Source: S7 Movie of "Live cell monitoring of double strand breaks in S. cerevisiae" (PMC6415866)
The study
The authors use fluorescently tagged repair and checkpoint proteins in living budding yeast to follow site-specific DNA double-strand breaks (DSBs), and ask how several breaks in one nucleus are arranged and move, and what this depends on.

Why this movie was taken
It is one of several time-lapse examples from strain VE290, with normal RAD52. Galactose turns on the HO endonuclease, which cuts three sites on three different chromosomes. Filming is 3 h after induction. Green is Ddc2-GFP, a checkpoint protein (yeast homolog of ATRIP) that binds at or near broken DNA. It is a single green panel from spinning disk confocal imaging. Z-stacks were spaced 0.5 µm; the frames are probably maximum projections, but this is not stated for the movie. The printed clock runs from 00:00 to 05:20, read as min:s, over 33 frames, so about 10 s per frame. Scale bar 5 µm.

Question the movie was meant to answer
Over several minutes, what do the number, position and brightness of Ddc2-GFP foci do in a cell with three DSBs?

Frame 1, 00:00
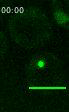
This budding yeast cell is sensing broken chromosomes, and its Ddc2-GFP has gathered into one compact focus although HO can cut three chromosomes. In yeast generally, nucleases resect the 5′ strands at a break at roughly 4 kb per hour, so three hours of induction can expose many kilobases of single-stranded DNA. RPA coats that DNA, and Ddc2 docks on the RPA, bringing the kinase Mec1 (yeast ATR), whose signalling through Rad53 holds the cell before anaphase. Many Ddc2 molecules on one long tract make a visible spot, so the focus reports checkpoint protein on resected DNA, not the cut itself.

Here nearly all the visible Ddc2 signal sits in a spot under 1 µm across, with only a faint haze around it, probably the unbound nuclear pool. The simplest reading is that several broken ends share one cluster, which Rad52, intact in this strain, could help hold together. One frame cannot exclude breaks overlapping in a projection, or sites not yet cut or resected. A neighbouring cell shows only a broad glow, perhaps a nucleus without a focus or one out of focus. The coming minutes test whether the focus stays single, splits, moves or changes brightness.

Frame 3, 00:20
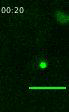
The broken-DNA cluster keeps its Ddc2 together while it moves. The focus stays single and compact, travelling only about 0.1 µm in the first 10 s and then roughly 0.3 µm sideways in the next 10 s. Steps of this size are within what thermally and ATP-driven chromatin motion produces in a yeast nucleus about 2 µm wide, so no directed pulling is needed. The neighbouring cell's diffuse Ddc2 glow also seems to shift slightly the same way, so some of the displacement may be whole-cell or stage drift, or the nucleus itself moving.

If separate breaks merely overlapped in projection, independent jiggling should tend to pull them apart. Staying together through this displacement mildly favours a physically linked cluster, though 20 s is short and a single resected break would look the same. The focus shows no clear gain or loss of brightness, so Ddc2 loading appears steady on this timescale.

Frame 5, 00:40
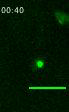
The Ddc2-coated damage site stays a single unit as it moves again, by about 0.15 µm in the first 10 s and 0.3 µm in the next, for a net shift of nearly 0.5 µm. The neighbouring cell's Ddc2 glow barely moves over the same 20 s, by less than 0.1 µm as far as its blurred edge allows, so shared stage drift explains little of this displacement. The nucleus may be moving in its cell, or the damaged chromatin within the nucleus. Without a nuclear-envelope or spindle-pole marker, these cannot be separated.

No second focus emerges, so if several breaks share this site, they remain together. The slightly dim centre at 00:40 is too fine to count as Ddc2 splitting or forming a ring, given the resolution and compression. Brightness does not change beyond frame-to-frame flicker. Bound Ddc2 may still be exchanging with the free pool, since balanced exchange would look equally steady.

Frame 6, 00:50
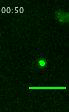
The damaged chromatin takes another step while keeping its Ddc2 together: the single focus moves about 0.3 µm in 10 s, partly toward the neighbouring cell, and leaves no Ddc2 spot behind. Any breaks sharing this site are therefore moving as one unit at this resolution, though one resected break would do the same.

In other yeast studies, Mec1, the kinase that Ddc2 brings to resected DNA, makes broken chromosomes, and often the rest of the genome, more mobile. The checkpoint complex marking this site could thus be helping it explore the nucleus, but a few steps without an undamaged control cannot show that. The neighbour's Ddc2 glow also changes outline and may shift similarly, so drift or nuclear movement remains possible.

The internal bright-and-dim pattern differs from 00:40, which supports treating the earlier dim centre as imaging noise. The focus shows no convincing net gain or loss of Ddc2.

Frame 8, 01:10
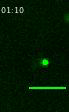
The damaged chromatin pauses and then jumps while still holding its Ddc2 in one place: the single focus moves under 0.1 µm in the first 10 s, then nearly 0.4 µm in the next, away from its earlier positions. Uneven steps like these fit chromatin that is briefly confined and then shifts, or a nucleus that moves abruptly; steady pulling would be expected to give more even steps.

The neighbouring cell's Ddc2 glow recedes in roughly the same direction, by about 1 µm at its blurred edge, and much of that occurs while the focus is nearly still. Uniform stage drift alone therefore cannot explain both, although the neighbour may be moving independently or leaving focus.

Faint haze now lies mainly behind the focus. If this is the unbound nuclear pool, the damage site may have moved toward one side of its nucleus, but compression makes that tentative. No second focus separates, and Ddc2 brightness shows no clear net change.

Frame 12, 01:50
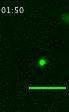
The damaged chromatin turns back, so its motion now looks more like wandering within a limited space than progressive travel. The single Ddc2 focus makes small steps of about 0.15 to 0.25 µm, including a shift and near-return around 01:30, then moves about 0.3 µm by 01:50, ending roughly 0.4 µm from its 01:10 position and largely undoing the last jump. Tethering of chromosomes within the nucleus could produce such reversals, but so could a rocking nucleus.

The neighbouring cell's Ddc2 glow also reverses, returning by roughly 0.3 to 0.4 µm in the same net direction, mostly before the focus makes its largest step. Shared drift may therefore contribute more than the last note implied, although the timing still does not match.

The focus looks slightly elongated at 01:30 but is compact again 10 s later, so no break has visibly separated. Its summed Ddc2 signal now runs about a tenth below the first minute, a small decline that could be photobleaching, a focus shift or slow Ddc2 loss. The haze is more even around the focus, leaving little support for a position near one side of the nucleus.

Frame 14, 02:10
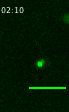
The Ddc2 cluster now seems to be coming apart into a large and a small unit, the first sign that more than one damaged site may share it. By 02:00 the focus has a shoulder about 0.3 µm from its centre. By 02:10 this is a dimmer lobe about 0.6 µm away, still joined to the main focus by signal. The lobe stays almost in place while the main focus moves, by about 0.2 µm and then 0.3 µm. Stage drift or nuclear translation would carry both together, so the two parts probably move relative to each other.

The lobe may be a separate break with less resected DNA, and so less Ddc2. It could also be one end of a single break, though in yeast MRX and other tethers usually keep ends together (PMC4762649). The earlier single-unit reading is weakened, since overlapping or loosely linked breaks now look plausible. Movement during the z-stack could also mimic a lobe, so the next frames must show whether it persists.

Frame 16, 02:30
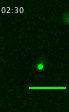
The possible split does not last: the damaged DNA again appears as one compact Ddc2 focus, so the last note's suggestion of a cluster coming apart is weakened. The side lobe fades to a faint extension by 02:20 and is no longer distinct at 02:30. A smaller damaged site may have swung out and rejoined the main one, as loosely tethered breaks could, but no lobe is seen travelling back. Loss of Ddc2, movement out of the sampled planes or a lobe produced by motion during the z-stack remain possible. The focus looks more concentrated at 02:30, but its summed signal does not rise and sits about a fifth below the start, so nothing shows that it absorbed the lobe's Ddc2.

Meanwhile the focus moves about 0.2 µm in each step, mostly in one direction, while the neighbour's Ddc2 glow barely shifts, so shared drift explains little of this. Faint haze again lies mainly behind it. If this is unbound nuclear Ddc2, the damage may be nearing one side of the nucleus, but without an envelope marker that stays a guess.

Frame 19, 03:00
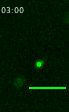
The damaged chromatin reverses again and keeps its Ddc2 in one main focus, which favours confined wandering over steady travel. The focus shifts about 0.15 µm, then takes two steps of roughly 0.2 to 0.25 µm back toward the haze it had been leaving, and by 03:00 the haze surrounds it more evenly. If that haze is unbound nuclear Ddc2, the damage has moved back inward, so its approach to one side of the nucleus was brief.

A dim shoulder appears at 03:00, about 0.5 µm from the focus on the side facing the neighbour. It could be the smaller damaged site reappearing, but uneven nuclear Ddc2 would look similar, so a second break is not established.

The neighbour's glow dims while a diffuse patch emerges about 3.5 µm away on the other side. It appears within 10 s, too fast for new Ddc2-GFP synthesis, so it is probably another nucleus entering focus, unless compression had hidden it. A focal shift could also affect the shoulder's visibility.

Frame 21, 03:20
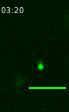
The damaged chromatin swings outward again with its Ddc2 in one focus, as confined wandering would predict. The focus moves about 0.15 µm, then 0.25 µm, continuing away from the neighbour, and by 03:20 the haze lies mostly on its trailing side. If the haze is unbound nuclear Ddc2, its lag suggests that the damage moved within the nucleus, since a translating nucleus would carry both together. Nuclear rotation or uneven haze could also produce this.

The shoulder seen at 03:00 is much weaker by 03:10. The faint extension at 03:20 trails behind the focus by about 0.6 to 0.7 µm and looks more like haze than a second Ddc2-loaded break, so a separate site remains unproven.

The diffuse patch persists but fades by 03:20, which supports a poorly focused neighbouring nucleus over a one-frame compression effect. The main focus is now smaller and its summed Ddc2 signal is about a third below the start. The loss has built up gradually, as bleaching or a focal shift would produce. Slow release of Ddc2 could contribute, but the nearby haze has also faded, so the focus is not dimming alone.

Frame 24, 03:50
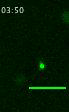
The damaged chromatin is now lingering in one small region, with its Ddc2 still held in a single focus, as expected for DNA tethered within the nucleus. The focus moves slightly farther from the haze, by about 0.15 µm, then drifts back by about 0.1 µm. It next steps about 0.2 µm, mostly toward the original neighbour and away from the newer diffuse patch, ending only about 0.2 µm from its 03:20 position. Nuclear rocking could also produce this small excursion.

No separate Ddc2 focus appears. A short extension on the trailing side is still present at 03:30, is lost at 03:40 and is faint again at 03:50, so it remains unclear whether it is a loosely held break or uneven haze. One resected break would look much the same. Ddc2 signal hardly changes over this half minute, although it remains about a third below the start.

The original neighbour's glow, nearly lost by 03:30, returns at the field edge at 03:40 and is clearer at 03:50, about 7 µm away, while the newer patch persists with a slight fade. The returning glow is probably the same nucleus moving back into the field or plane of focus. It extends inward as the focus moves partly toward it, so uniform drift does not explain both motions.

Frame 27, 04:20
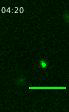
The damage site may be showing its two-part structure again. A dim Ddc2 lobe sits roughly 0.5 to 0.6 µm from the main focus, on the side of the haze, and stays joined to it. It grows out of the faint extension at 03:50, strengthens by 04:00 and is still present, though changing in angle and shape, at 04:20. That outlasts the 02:10 lobe, so a single-frame artefact is less likely.

A second, less resected break loosely held to the main cluster would fit, as would decondensed ends of one break. Dense nuclear haze beside the focus remains an alternative, because no dark gap separates the parts.

The main focus makes small steps of roughly 0.1 to 0.15 µm, netting about 0.3 µm toward the neighbour's glow at the field edge. The lobe stays alongside, suggesting a link or shared nuclear motion. Ddc2 signal at the site stays near its reduced level of about two thirds of the start, so the lobe need not have formed at the main focus's expense.

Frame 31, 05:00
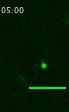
The damaged chromatin has become much quieter, and its Ddc2 is again concentrated in one compact focus. Each 10-s step is now about 0.1 µm or less, adding up to only about 0.15 µm in 40 s, whereas earlier steps often reached 0.2 to 0.4 µm. The site may be temporarily held by neighbouring chromatin or a nuclear tether, or the nucleus itself may have stopped rocking; a quiet run in a random walk is also possible.

The side lobe weakens from 04:30, changes angle at 04:40 and is only a trace by 05:00, so the last note's case for a lasting second site is weaker. A less resected break could have rejoined the cluster or moved behind it in projection, but no lobe is seen merging. The main focus dims as well, to roughly half its starting signal by 05:00, while the haze, the neighbour's glow and the diffuse patch all fade. This shared decline points to bleaching or a focal shift, which could also push the lobe below detection. Slow release of Ddc2 from the DNA is not excluded, but a compact focus remains, so some checkpoint protein is still held on resected DNA.

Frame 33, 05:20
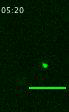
The damaged chromatin ends the movie still quiet, with its Ddc2 in one focus. The focus moves less than 0.1 µm and then slightly more than 0.1 µm, extending the slow phase to about a minute. No earlier minute was this quiet, so temporary confinement or a stiller nucleus is now more plausible than a chance run. The focus looks more angular at 05:20, by too little to count as a break separating, and the earlier side lobe does not clearly return.

Over five minutes, this cell shows one dominant site that wanders and reverses but never resolves into three lasting foci. Clustering of several resected breaks, perhaps supported by Rad52, fits this, although one visible break or overlapping sites would also fit. The focus loses about half its displayed signal along the way, but the haze, the neighbour and the diffuse patch fade too, so bleaching or a focal shift probably accounts for much of the loss. Gradual Ddc2 release cannot be excluded. Because a distinct focus persists, at least some resected DNA probably remains unrepaired and available for Mec1 signalling. This movie cannot show checkpoint output, or whether Rad52 or Ddc2 drives the motion or the clustering.

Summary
HO cuts chromosomes, nucleases resect the ends, and RPA coats the exposed single strands. Ddc2 binds the RPA and brings Mec1 to the damage, so its focus reports resected DNA under checkpoint surveillance. Three hours into induction, this cell holds nearly all its visible Ddc2 in one compact focus (00:00).

The focus moved in uneven steps of up to about 0.4 µm with frequent reversals (00:20 to 03:50), as expected for tethered chromatin or a rocking nucleus. A dimmer lobe appeared at 02:00 to 02:10 and was gone by 02:30. Weaker extensions came and went at 03:00 to 03:30, and a lobe lasted from about 03:50 to 04:40. Steps then shortened to roughly 0.1 µm or less until 05:20.

The focus ended about 0.6 µm from its start, having ranged over about 0.8 µm. Its displayed Ddc2 signal fell gradually by about half, while the haze and the other cells' glows also faded. A focus persisted, so some resected DNA probably remained unrepaired.

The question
The movie answers this partly. Number is clearest: one dominant Ddc2 focus throughout (00:00, 00:50, 02:30, 03:50, 05:20), with occasional attached lobes (02:10, 04:00 to 04:20) but never three lasting foci. In position, the focus wanders and reverses within less than a micrometre, then slows. Without an envelope or spindle-pole marker, nuclear and chromatin motion cannot be separated. In other yeast, a single break wandered with a confinement radius of about 1 µm relative to the spindle pole, and the pole itself moved about as much relative to the bud neck (PMC12325611). Brightness declines steadily, to about two thirds by 03:20 and half by 05:20. Bleaching or a focal shift probably explains much of this, and early saturation may hide part of the fall.

Three clustered breaks fit, and two breaks on different chromosomes usually share one Rad52 focus in other work (PMC7924958), but no frame shows that all three sites were cut or lie in this focus. The companion movies add limits. Two other cells of this strain (S4, S8) show two or more clearly separate foci, while S6 shows one, so a single focus is only one of the arrangements seen with Rad52 present. A rad52Δ cell (S2) keeps three or more separate foci, which fits a role for Rad52 in joining breaks, but single examples cannot establish it. No uncut cell was compared.

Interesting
1. The transient lobes may be a less resected break that joins loosely and rejoins, or one end of a single break. Confidence is low, since the lobe never separates and z-stack motion could mimic it. In S8, foci do move apart and close again within minutes, so the first idea is plausible. Tagging each HO site with its own operator array alongside Ddc2 would show which DNA forms it.

2. The slow final minute may reflect capture by a nuclear tether, a stiller nucleus or chance. I am fairly sure that steps shorten, since no earlier minute was as quiet, and unsure why. Tracking many cells relative to a spindle-pole or nuclear-pore marker, with and without Mec1 activity or nuclear tethers, would separate these.

3. The focus loses about half its displayed signal, whereas foci in three other movies of this strain lost only about a fifth over five to six minutes. The fading neighbours point to bleaching or a focal shift in this field, but Ddc2 could also be leaving the DNA. Confidence is low. Unsaturated z-stacks with a bleaching control would measure true loss, and FRAP of the focus would measure exchange. A second nuclear marker would show whether the neighbour lacks a focus or is out of focus.

